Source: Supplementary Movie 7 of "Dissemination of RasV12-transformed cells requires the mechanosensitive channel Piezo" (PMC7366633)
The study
The authors express oncogenic RasV12 in intestinal stem cells and enteroblasts of the adult Drosophila midgut, ask whether and how such cells leave an intact tissue, and test what the mechanosensitive channel Piezo does in this.

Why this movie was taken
It is the Piezo-knockdown condition, filmed for comparison with guts expressing RasV12 alone. A dissected adult female posterior midgut is imaged ex vivo by confocal microscopy in culture medium. The esg-ts driver turned on GFP, RasV12 and piezo RNAi (line 8486) in stem cells and enteroblasts for 2 days at 29 °C. Green is GFP, marking the cells manipulated by the driver; no other marker is shown. Single panel; each frame is a projection of a 25 µm stack. A clock at top right runs for about 4 h; frame interval not stated. Scale bar 250 µm. The film opens with a title card over a dimmed image.

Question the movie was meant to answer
Over 4 h, what do the GFP-labelled cells do in shape and position, and does anything green appear outside the gut, when piezo is knocked down in RasV12 cells?

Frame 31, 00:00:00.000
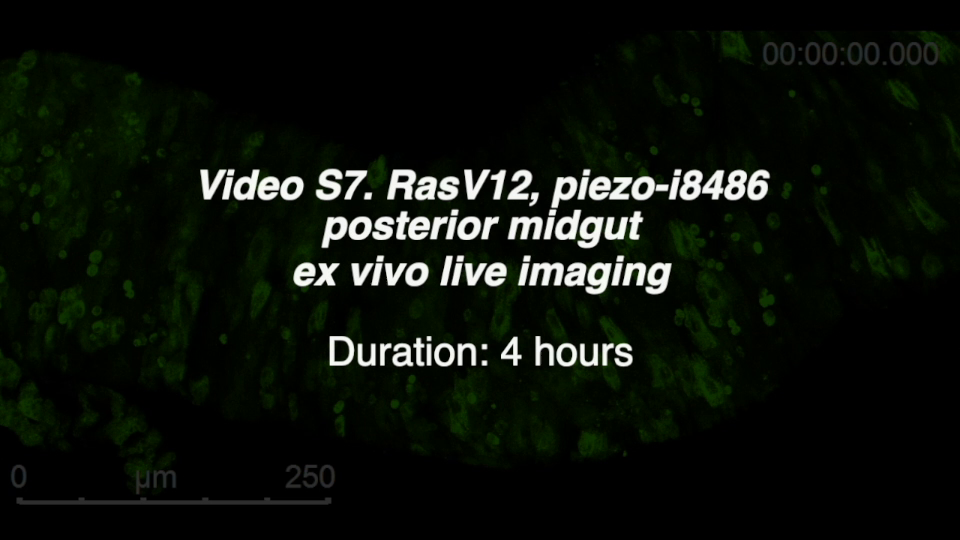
The adult fly midgut is a tube of large absorptive enterocytes and scattered enteroendocrine cells. Intestinal stem cells sit at its base, against basement membrane and visceral muscle, and each division can yield an enteroblast that grows into an enterocyte. Here, two days at 29 °C have let esg-ts drive GFP, RasV12 and piezo RNAi in stem cells and enteroblasts. In other work, RasV12 drives these cells to proliferate and grow. To leave basally, a cell would have to loosen its contacts and pass both matrix and muscle. Piezo opens under membrane tension and admits calcium, which could link mechanical stress to protrusion or matrix breakdown; the knockdown tests whether exit needs that link.

At the start, the GFP-labelled population is dense and mixed. Small, compact, rounded cells, some in touching pairs that may be recent sisters, lie among larger cells with a dark, probably nuclear, centre, many stretched along a common direction. The large ones are probably growing enteroblasts or their progeny retaining GFP. The gut margin looks smooth, with no clear labelled cells free in the medium, though the title card dims the view. Labelled, lumpy tissue beside the gut, across a dark gap, is probably a Malpighian tubule, whose renal stem cells also express escargot (PMC7093152), so it should not be counted as escaped cells.

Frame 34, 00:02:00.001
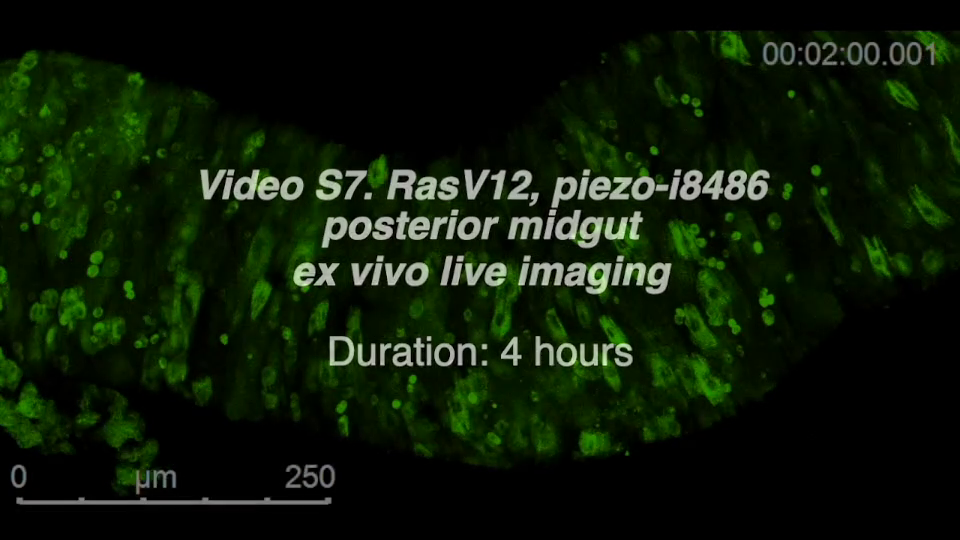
The labelled cells hold their shapes and places over these two minutes. The apparent gain in GFP is only the title card fading, so it reports no change in expression. Two minutes is short for division or for crossing matrix and muscle, so this stillness says nothing yet about piezo knockdown.

The clearer view shows that the larger cells, roughly 25–30 µm long with dark centres, mostly stretch across the gut's long axis, around its circumference. Circular visceral muscle runs that way, so its tension or the folding of the epithelium may be shaping them; compact cells about 8 µm wide stay round among them. No labelled cell lies clearly free beyond the margin; a tiny speck there was already present at time zero.

The neighbouring tissue looks narrow and lumpy, as a Malpighian tubule would. The tubule's own stem cells switch on the esg-ts driver in explants (PMC9578704), so its GFP is probably real expression rather than autofluorescence or cells that left the gut.

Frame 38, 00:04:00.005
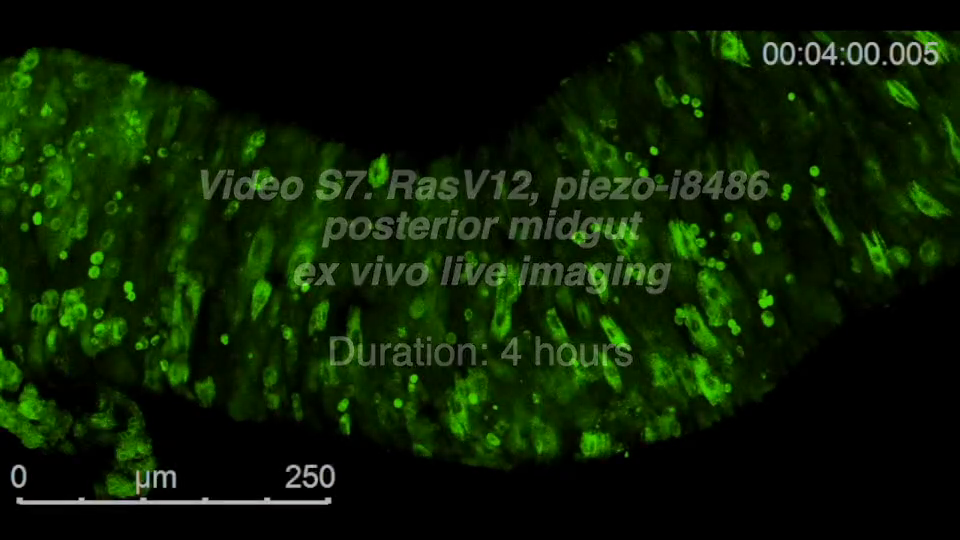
The labelled stem cells and enteroblasts again hold their shapes and places: the same round pairs and elongated cells keep their spacing, with no clear division, protrusion or shedding. The gut outline is steady too, so there is no obvious peristaltic contraction of the visceral muscle at these time points. That makes the gut a stable reference for judging later cell movement, but four minutes of calm cannot yet be credited to piezo knockdown. The further gain in GFP is still the title card fading.

What does move is the lumpy tissue beside the gut, whose end bends into a more open hook and shifts by several micrometres while the gut cells next to it stay still. It therefore moves independently of this stretch of epithelium, perhaps as a loosely held Malpighian tubule pulled by its own muscle or nudged by the medium. Its movement should not be read as cells leaving; the speck at the gut margin has not visibly grown or multiplied.

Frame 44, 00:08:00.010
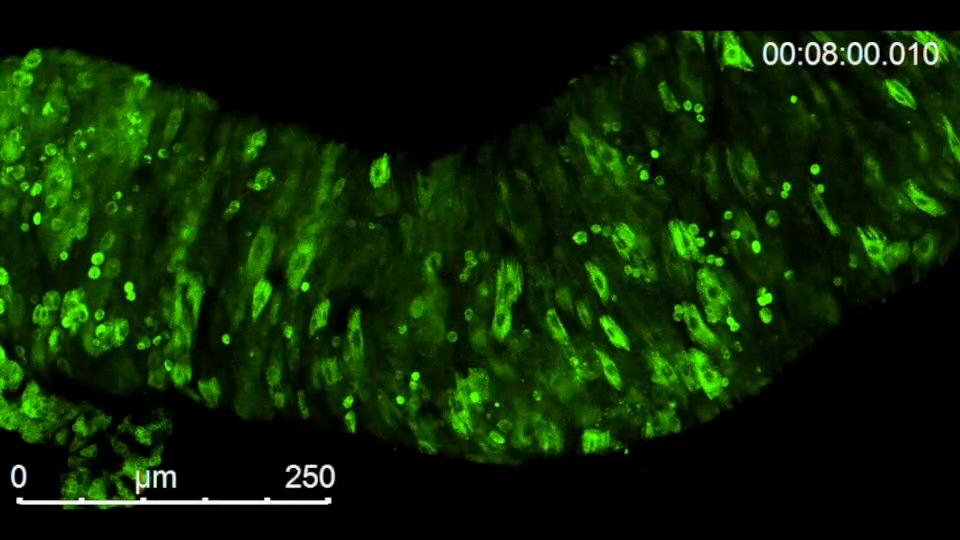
The labelled cells still keep their shapes and neighbours. In the clear view, round pairs stay paired and spindle-shaped cells show no new protrusion, division or exit. Any few-micrometre shifts, mainly toward the anterior end, carry neighbouring cells together, which fits slight movement of the gut wall rather than migration. Eight minutes remains too short to credit piezo knockdown.

With the title card gone, several large cells show parallel GFP stripes and comb-like ends running along their length, around the gut's circumference. These are probably basal surfaces grooved by the bands of circular muscle, which strengthens the idea that muscle shapes them. Because the stripes were there earlier and do not lengthen, they should not be read as invasive protrusions, although actin-based extensions cannot be excluded without a muscle or actin marker.

The lumpy neighbouring tissue moves again, its hooked end rearranging into a broader, gap-filled mesh, probably a loose tubule turning. The marginal speck stays put, and no labelled cell has clearly entered the medium.

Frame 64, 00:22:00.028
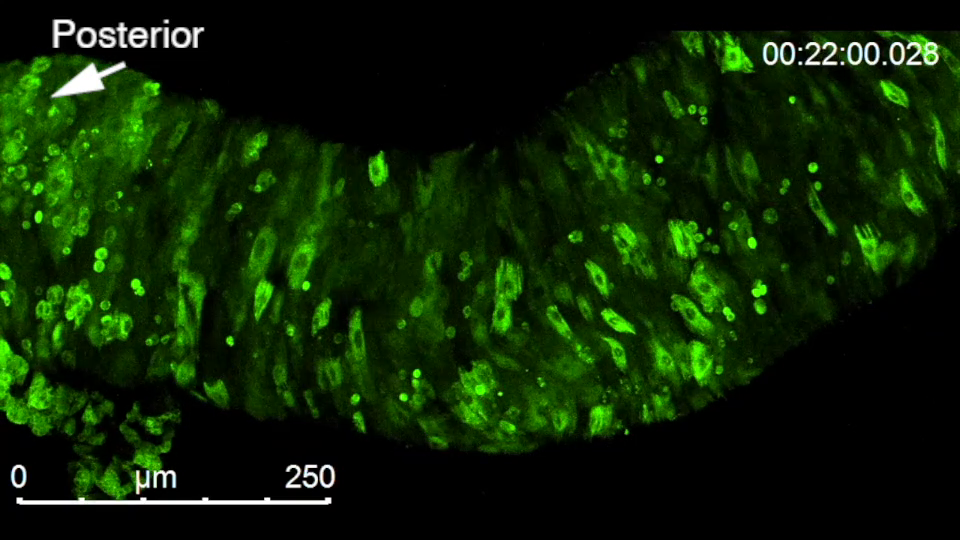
The gut narrows at its bend, and the labelled cells deform with it rather than migrating. Over 14 minutes the convex margin draws inward by roughly 10–15 µm, fastest between 10 and 20 minutes and without rebound, while the concave margin just posterior to the bend also shifts inward by several micrometres. Cells in between move much less. Several spindle-shaped cells in the convex half tilt further from their starting angle, and one gains a more tapered end. Because neighbours keep their order and tilt together, shortening of circular visceral muscle probably contributes, although slight rolling or a change in which depth of the tube is imaged would also narrow the outline. The taper alone cannot be taken as invasive protrusion.

The marginal speck rides about 14 µm inward with the wall, so it is probably attached rather than free in the medium. Fine GFP puncta are now distinct among the cells just inside it. Round pairs remain paired, the striped ends persist without lengthening, and no labelled cell clearly leaves. That is compatible with reduced exit after piezo knockdown, but still early and without the RasV12-alone control.

The posterior label places the shifting, lumpy tissue toward the hindgut junction, where Malpighian tubules attach, strengthening that identification.

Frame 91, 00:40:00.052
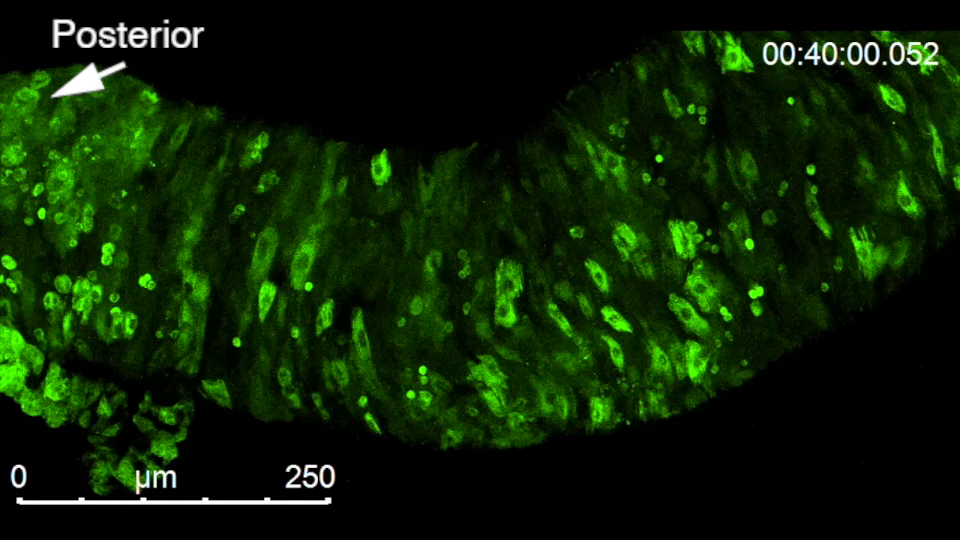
The gut wall keeps shortening and carries its labelled cells along. Posterior cells move roughly 5–10 µm toward the bend, anterior ones a few micrometres back toward it, and cells along the bend's convex side slide several micrometres, partly in one step of about 4 µm near 34 minutes; cells deeper in the bend barely move. This convergence, with neighbours in order, suggests shortening along the gut, probably by longitudinal visceral muscle, though bending or rolling could contribute. It argues against individual migration.

At that step two bright round bodies beside a large striped cell near the convex margin vanish together, and the large cell's outline changes at once. A simultaneous change in neighbours fits the wall shifting in depth better than two cells dying or leaving.

Among the posterior cells, one compact pair comes to look three-lobed after about 30 minutes and stays so. A late division is possible in RasV12 cells, but no mitotic rounding or splitting is resolved, so a hidden neighbour turning into view is equally likely.

The probable tubule shifts partly with the posterior wall. No labelled cell visibly separates into the medium, which is compatible with blocked exit but still not proof.

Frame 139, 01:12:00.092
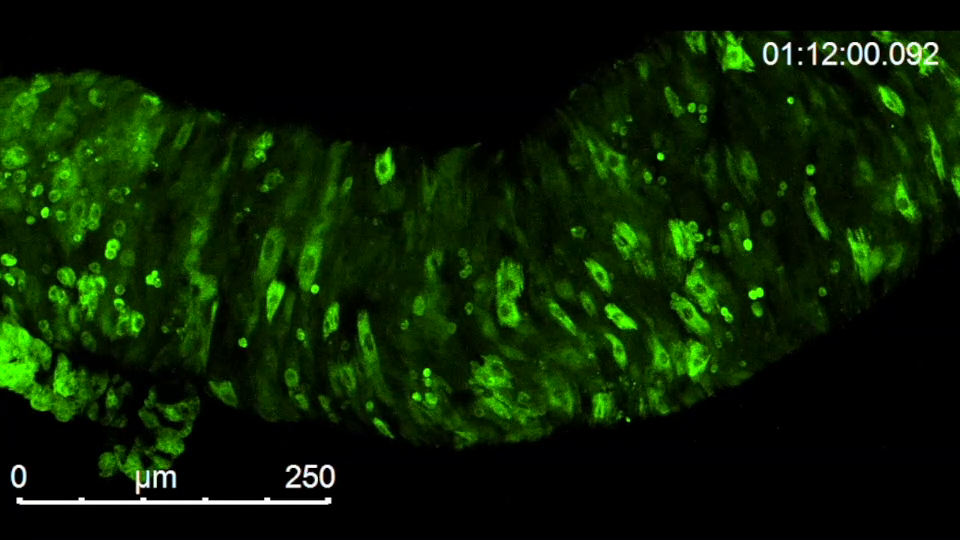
The posterior gut wall keeps creeping toward the bend, though more slowly: most labelled cells there move about 4–7 µm in 32 minutes, while those in the middle of the bend and further anterior shift by 2–4 µm or less. Neighbours stay in order, so the cells are still being carried, probably by slow tonic shortening or rolling of the muscle-wrapped tube rather than crawling.

One compact posterior cell does change abruptly. It is the brighter of two touching cells, and within two minutes, between 46 and 48 minutes, its body vanishes and leaves a bright speck about 2–3 µm across, while its dimmer ring-shaped partner stays in place. It does not recover. So sudden a loss suggests that the membrane ruptured and cytoplasmic GFP leaked out, leaving a condensed remnant; a small shift of the wall at the same step means that turning out of the imaged depth is also possible, although the unchanged partner argues against it. No labelled body appears outside, so this should not be counted as basal exit. A thin sliver also emerges beside a large posterior cell, more likely a cell edge tilting into view than a protrusion.

The three-lobed cluster neither splits further nor separates, leaving the late-division guess unsupported. With exit still not visible, piezo's role needs the RasV12-alone comparison.

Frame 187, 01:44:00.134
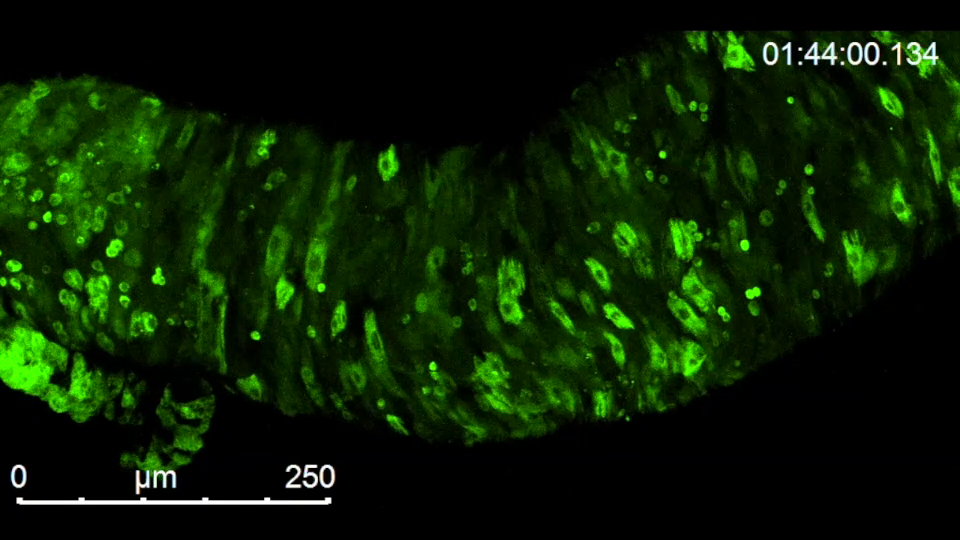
The gut wall is shearing as well as shortening, and it carries its labelled cells along. In the posterior half, cells near the convex margin move roughly 10–18 µm toward the bend, while cells near the opposite margin move only 2–4 µm. Most neighbours stay in order and the probable tubule travels with them, so uneven muscle shortening, rolling or a tubule tug is likelier than migration. The slowing I noted earlier did not continue here.

Some contacts rearrange within this shear. A bright, touching pair of round posterior cells turns by about 20° away from the circumference without separating, and a compact cell comes clear of the larger striped cells it had touched. Tissue layers sliding past one another could do both, so active movement is not required.

The thin posterior sliver brightens and lengthens to about 60 µm beside a dark cleft, probably a cell edge exposed along a wall fold. One nearby spindle-shaped cell becomes shorter, through retraction or tilt.

In a cluster near the convex margin, several small bright cells fade while one stays bright; death or loss from the imaged depth could explain this. A faint thread appears between gut and tubule, but it is too thin to be a rounded cell, and no clear labelled cell body appears outside.

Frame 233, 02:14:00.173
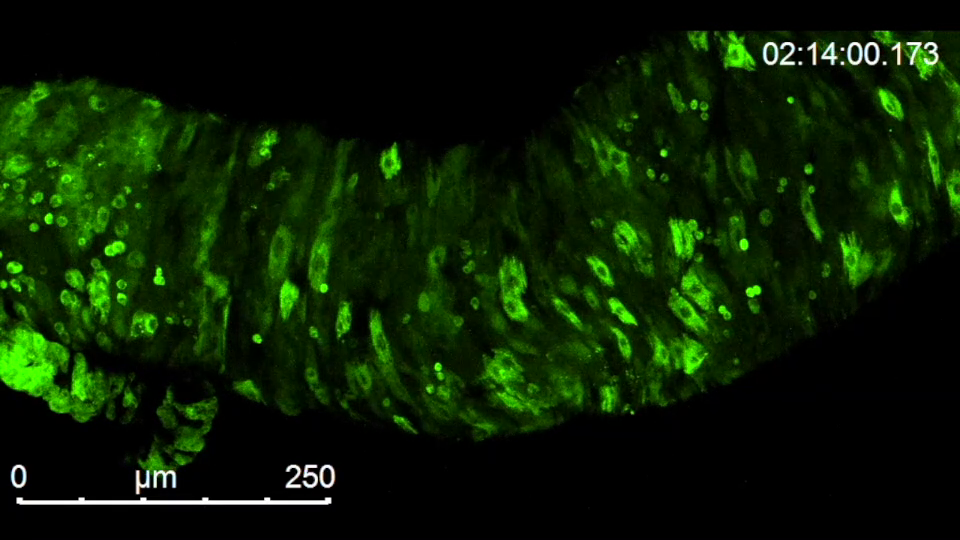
The gut wall is still deforming, but more gently. Labelled cells in the posterior half move only about 1–4 µm and those along the convex side of the bend up to about 10 µm, partly in small steps just before two hours, while those further anterior barely shift. Neighbours mostly keep their order, which fits the visceral muscle and wall settling after the stronger shear rather than cells crawling.

The bright posterior pair nevertheless turns by roughly another 20° without parting. The wall around it hardly moves now, so very local shear or rearrangement of the pair itself becomes more likely; GFP alone cannot separate these.

Two earlier changes partly reverse. The long posterior sliver shortens from about 60 to 45 µm as its lower end fades late in the interval, supporting an edge briefly exposed by a fold. Small round cells that had faded in the convex-side cluster come back into view, so tilt or imaged depth now explains that loss better than the death I suggested.

Fine GFP puncta persist among cells near the convex margin, no more numerous than early in the film. They may be vesicles or fragments of a damaged cell, but they stay within the gut outline. The marginal speck still travels with the wall, and no labelled cell body appears outside. After more than two hours, that absence fits restrained exit, pending comparison with RasV12 alone.

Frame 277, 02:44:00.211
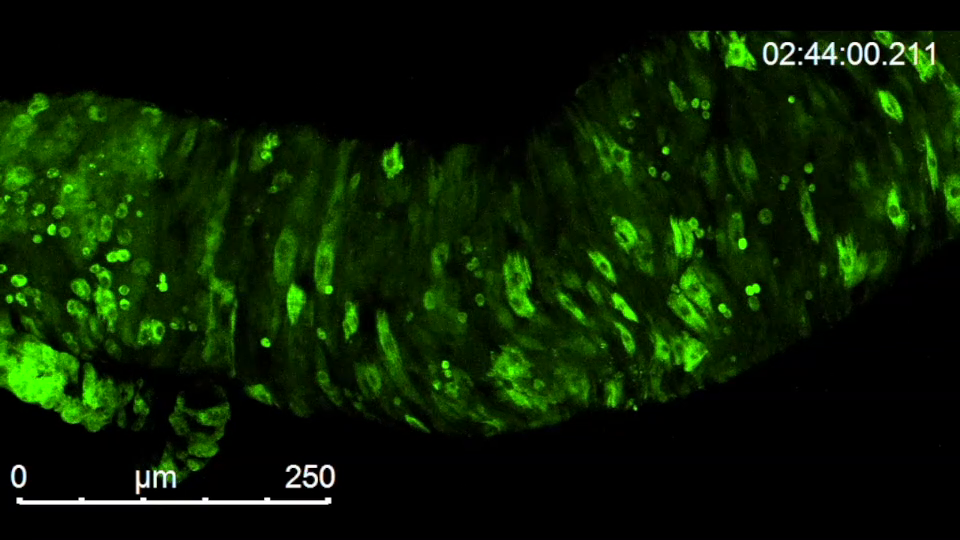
One compact posterior cell now begins to bud. From about 2 h 20, a bright nub appears at the edge of the cluster that had looked three-lobed, and by 2 h 44 it stands out as a small knob roughly 2–3 µm wide, pointing toward the posterior. It is probably a bleb or a short, knob-ended protrusion, although a piece of a hidden neighbour turning into view is possible. RasV12-alone cells in this study's other movies make larger blebs that break up, so piezo knockdown may not abolish such activity altogether. The knob overlies the gut in projection, so it is not evidence of exit. Over the same period the cluster's third lobe merges or passes out of view, leaving two.

The gut wall has not settled as I suggested: posterior cells near the convex margin slide about 7–12 µm toward the bend, while those near the concave margin of the same stretch move only 2–3 µm and anterior cells barely shift. At the posterior end, both margins also swing toward the convex side. The probable tubule moves too, which fits tonic visceral muscle shortening or rolling rather than migration.

The bright pair completes its turn and now lies almost along the gut axis, still joined. Puncta near the convex margin, including the speck, remain at the wall, and no labelled cell body enters the medium after 2 h 44 min, consistent with restrained exit.

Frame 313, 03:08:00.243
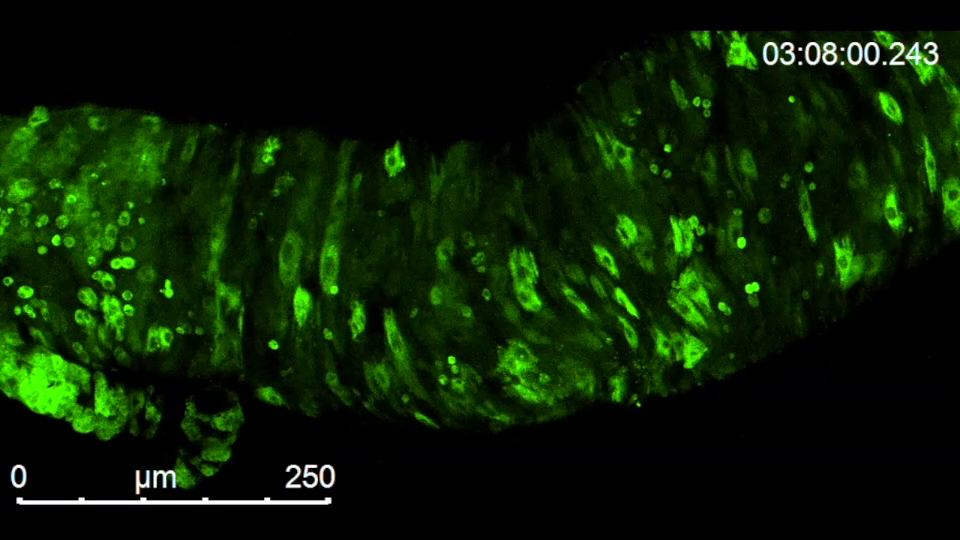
The posterior gut is swinging slowly and taking its labelled cells with it, so the bend is opening. Over 24 minutes, cells at the posterior end and the neighbouring probable tubule move about 6–10 µm toward the convex side, while cells at the bend's outer edge shift a few micrometres inward and anterior cells barely move. This looks more like straightening than simple shortening, probably from uneven visceral muscle tone or a pull at the attached hindgut end. Neighbours keep their order, so migration remains unlikely.

The small bud on the compact posterior cell continues to extend. Its bright tip now sits about 2–3 µm clear of the cell edge, joined by a fainter neck, which resembles a knob-ended protrusion or a bleb being drawn out more than a rounded cell leaving. The bright posterior pair stays joined in its new orientation along the gut. The long posterior sliver dims and its visible length shrinks as the wall turns, which favours a fold edge leaving view over a growing protrusion.

The marginal speck still travels with the wall and is far smaller than a cell. No labelled cell body appears in the medium after 3 h 8 min, still compatible with restrained exit.

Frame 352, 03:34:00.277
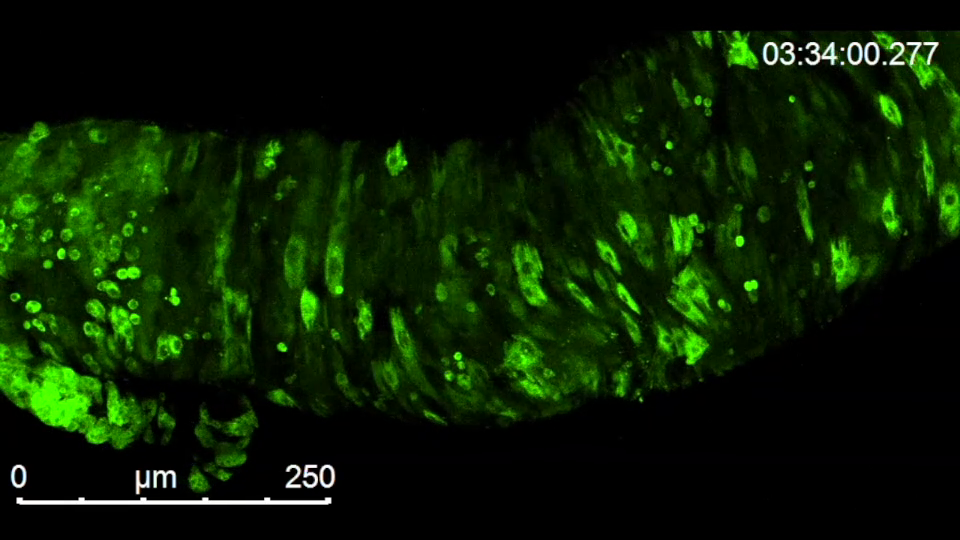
The gut keeps straightening, now in a pattern that points more clearly to its outer side shortening. Over 26 minutes, posterior cells near the convex margin slide about 6–11 µm toward the bend, against only a few micrometres along the concave margin, while the posterior end swings roughly 8–14 µm toward the convex side. The bend's outer edge draws in slightly and anterior cells barely move. The drift is slow, without rebound, so tonic shortening of longitudinal visceral muscle on the outer side could explain it better than peristalsis, though a pull from the hindgut or probable tubule, which moves too, remains possible.

Most labelled cells travel as neighbours and pairs stay joined. The compact posterior cell is the exception: the tip of its bud moves out to about 3–4 µm from the cell edge, still linked by a thin neck. This slow extension, over more than an hour, is unlike the rapid swelling and retraction typical of blebs in other cells, so a thin protrusion with a swollen tip, or a fragment being left behind as the cell shifts, fits at least as well. One posterior cluster reveals a sharper ring-shaped cell, probably through tilt. The marginal speck remains at the wall, and no labelled cell body appears outside after 3 h 34 min.

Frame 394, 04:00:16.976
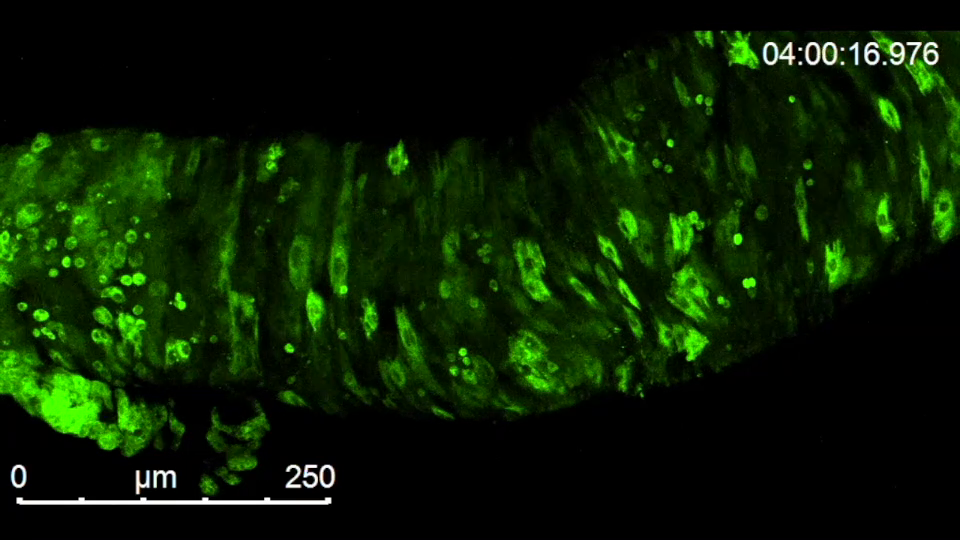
The gut wall is now shortening from both ends along its outer curve. Over 26 minutes posterior cells and the probable tubule move about 5–9 µm, toward the bend and the convex side. The most anterior cells, which had barely moved, slide about 4–8 µm back toward the bend, and the convex margin with its speck draws inward several micrometres. Cells along the concave margin near the bend hardly move. Convergence from both ends fits tonic shortening of longitudinal visceral muscle and weakens a hindgut or tubule pull as the sole cause.

Most labelled cells remain passengers: pairs stay joined, and a few anterior spindles look slimmer, probably through tilt as the wall turns. The bud on the compact posterior cell ends with its tip nearly 5 µm from the cell edge, on a faint neck; it neither retracts nor clearly breaks off.

After four hours no labelled cell body has visibly left the gut. In the RasV12-alone gut filmed in this study, round labelled bodies bulge from the margin and small GFP particles lie in the medium by this time, so the clean margin here fits a requirement for Piezo in RasV12-driven exit. One gut imaged to 25 µm cannot exclude exit on the far side or into the lumen, and more guts would be needed to measure the difference.

